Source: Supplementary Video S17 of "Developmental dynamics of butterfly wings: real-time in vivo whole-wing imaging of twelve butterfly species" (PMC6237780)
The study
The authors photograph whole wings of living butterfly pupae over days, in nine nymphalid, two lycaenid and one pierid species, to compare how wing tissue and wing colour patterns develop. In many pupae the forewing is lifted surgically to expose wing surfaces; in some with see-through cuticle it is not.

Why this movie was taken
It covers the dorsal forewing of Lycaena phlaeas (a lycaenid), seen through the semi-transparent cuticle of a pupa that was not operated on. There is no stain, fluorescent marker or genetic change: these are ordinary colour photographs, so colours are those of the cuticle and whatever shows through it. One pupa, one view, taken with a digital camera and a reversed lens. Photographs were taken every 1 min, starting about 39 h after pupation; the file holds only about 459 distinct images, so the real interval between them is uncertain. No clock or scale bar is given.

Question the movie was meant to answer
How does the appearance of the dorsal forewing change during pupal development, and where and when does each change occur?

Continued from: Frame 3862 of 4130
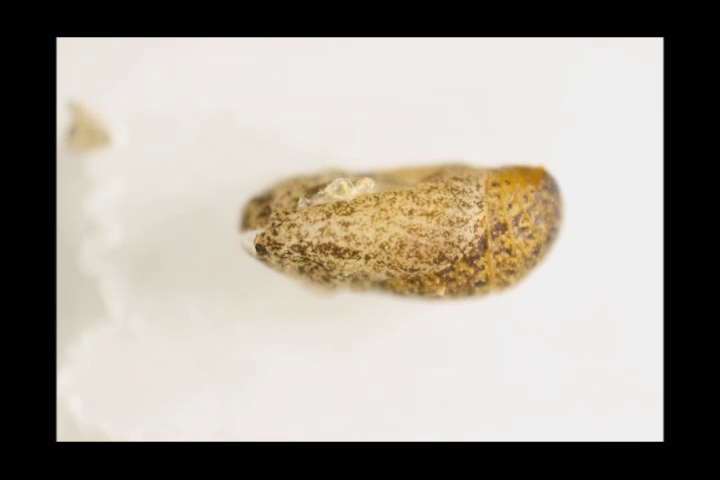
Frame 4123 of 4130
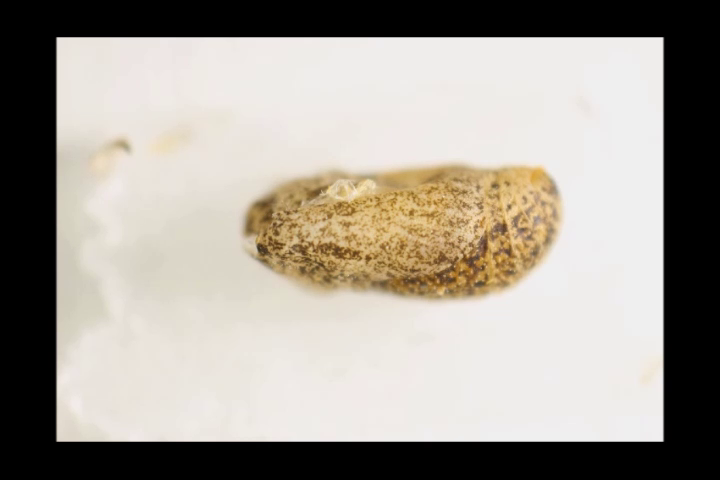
The empty pupal case is drying out, with no living wing left inside to change. Its abdominal part loses most of the amber tone it gained at emergence, already lightening early and turning pale buff on the ventral side within roughly the first third of the interval. It then barely changes, while the dark speckles keep their places. Fading of stable cuticle pigment would not be expected to be so quick, so evaporation of residual fluid, perhaps moulting fluid or meconium left by the adult, is more likely. As air replaces liquid in and behind the thin shell, it scatters more light.

A small orange patch persists at the ventral rear end, where it was present throughout development, so it probably belongs to the cuticle. Some amber also remains along the dorsal flank, perhaps as thicker cuticle or dried residue. The split and its crumpled membranes stay in place. The tan object beyond the head changes shape early, then hardly moves; it could be part of the resting adult, but its wing expansion cannot be followed here.

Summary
The forewing builds scales as single-cell outgrowths, and each scale fills with pigment according to its position. From about 39 h after pupation, this wing stayed patternless for most of the movie, only growing paler and less green. The presumed eye darkened first, turning maroon by frame 2089 and nearly black by 2611. The wing yellowed diffusely from about 1567 and turned orange by 3043. Melanin then appeared in the discal-cell spot near 3043, in the outer spots by 3115 and in border patches by 3169. The border joined by 3223 and spread outward, reaching the mid-wing rim last (after 3304), while the copper scales turned darker red. The ground darkened to charcoal by about 3565, when the abdomen was greying too.

The ventral strip near the head paled in steps from about 3515, the dorsal thorax from about 3606 and the head by 3718, probably because air separated the adult from its case. Between 3718 and about 3750 the copper brightened, the border greyed and the abdomen lightened, too late and too fast for new pigment. The adult left between 3853 and 3862 through a ventral split. The abdominal case turned amber and then paled, probably by wetting and drying. These are movie positions; the uncertain image interval prevents conversion to hours.

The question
The movie answers the question partly. It clearly shows the order and place of visible changes: a diffuse golden ground (2611), darkening orange strongest in the outer half (3043), discal then outer spots (3043–3115), a patchy border that starts toward the rear edge and ends toward the leading edge (3115–3169), fuses (3223) and extends to the rim (3304–3565), with general darkening (3304–3565). Spot and border formation occupies a small fraction of the movie.

Earlier stages remain unclear, because speckled cuticle hides scale growth and faint colour. Late darkening and brightening (3439–3772) mix pigment, fluid and underlying tissue. Exact ages cannot be given, and one pupa cannot show normal variation.

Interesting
1. Copper blocks turn redder while adjacent scales melanise (3223–3304). Orange and melanin programmes may overlap in neighbouring scales rather than follow a strict sequence. The hue change is clear, but redness itself rises little while yellow and brightness fall, so darkening beneath could explain part of it. Staged wings could be dissected for pigment extraction, single-scale spectroscopy and localisation of pigment enzymes.

2. Paling moves through the body before emergence: ventral strip (about 3515), dorsal thorax (3606), head (3718), then copper, border and abdomen together (3718–3750). Fluid withdrawal may progress across the body and reach the wing late; in a moth, moulting fluid is fully absorbed about an hour before emergence (PMC8950211). I am fairly confident that the cause is optical, but less sure that it is air. Optical coherence tomography could look for the gap, and wetting dissected late wings should reverse the brightening.

3. Border melanin begins in separate patches, from the rear edge forward, then extends as fingers towards the rim (3115–3304). Vein-bounded compartments may time melanin synthesis independently along a gradient, or scale maturation may lag at the margin. The sequence is clear, but its link to veins is tentative. Imaging exposed wings with veins visible, alongside staining for melanin enzymes, would separate these ideas.

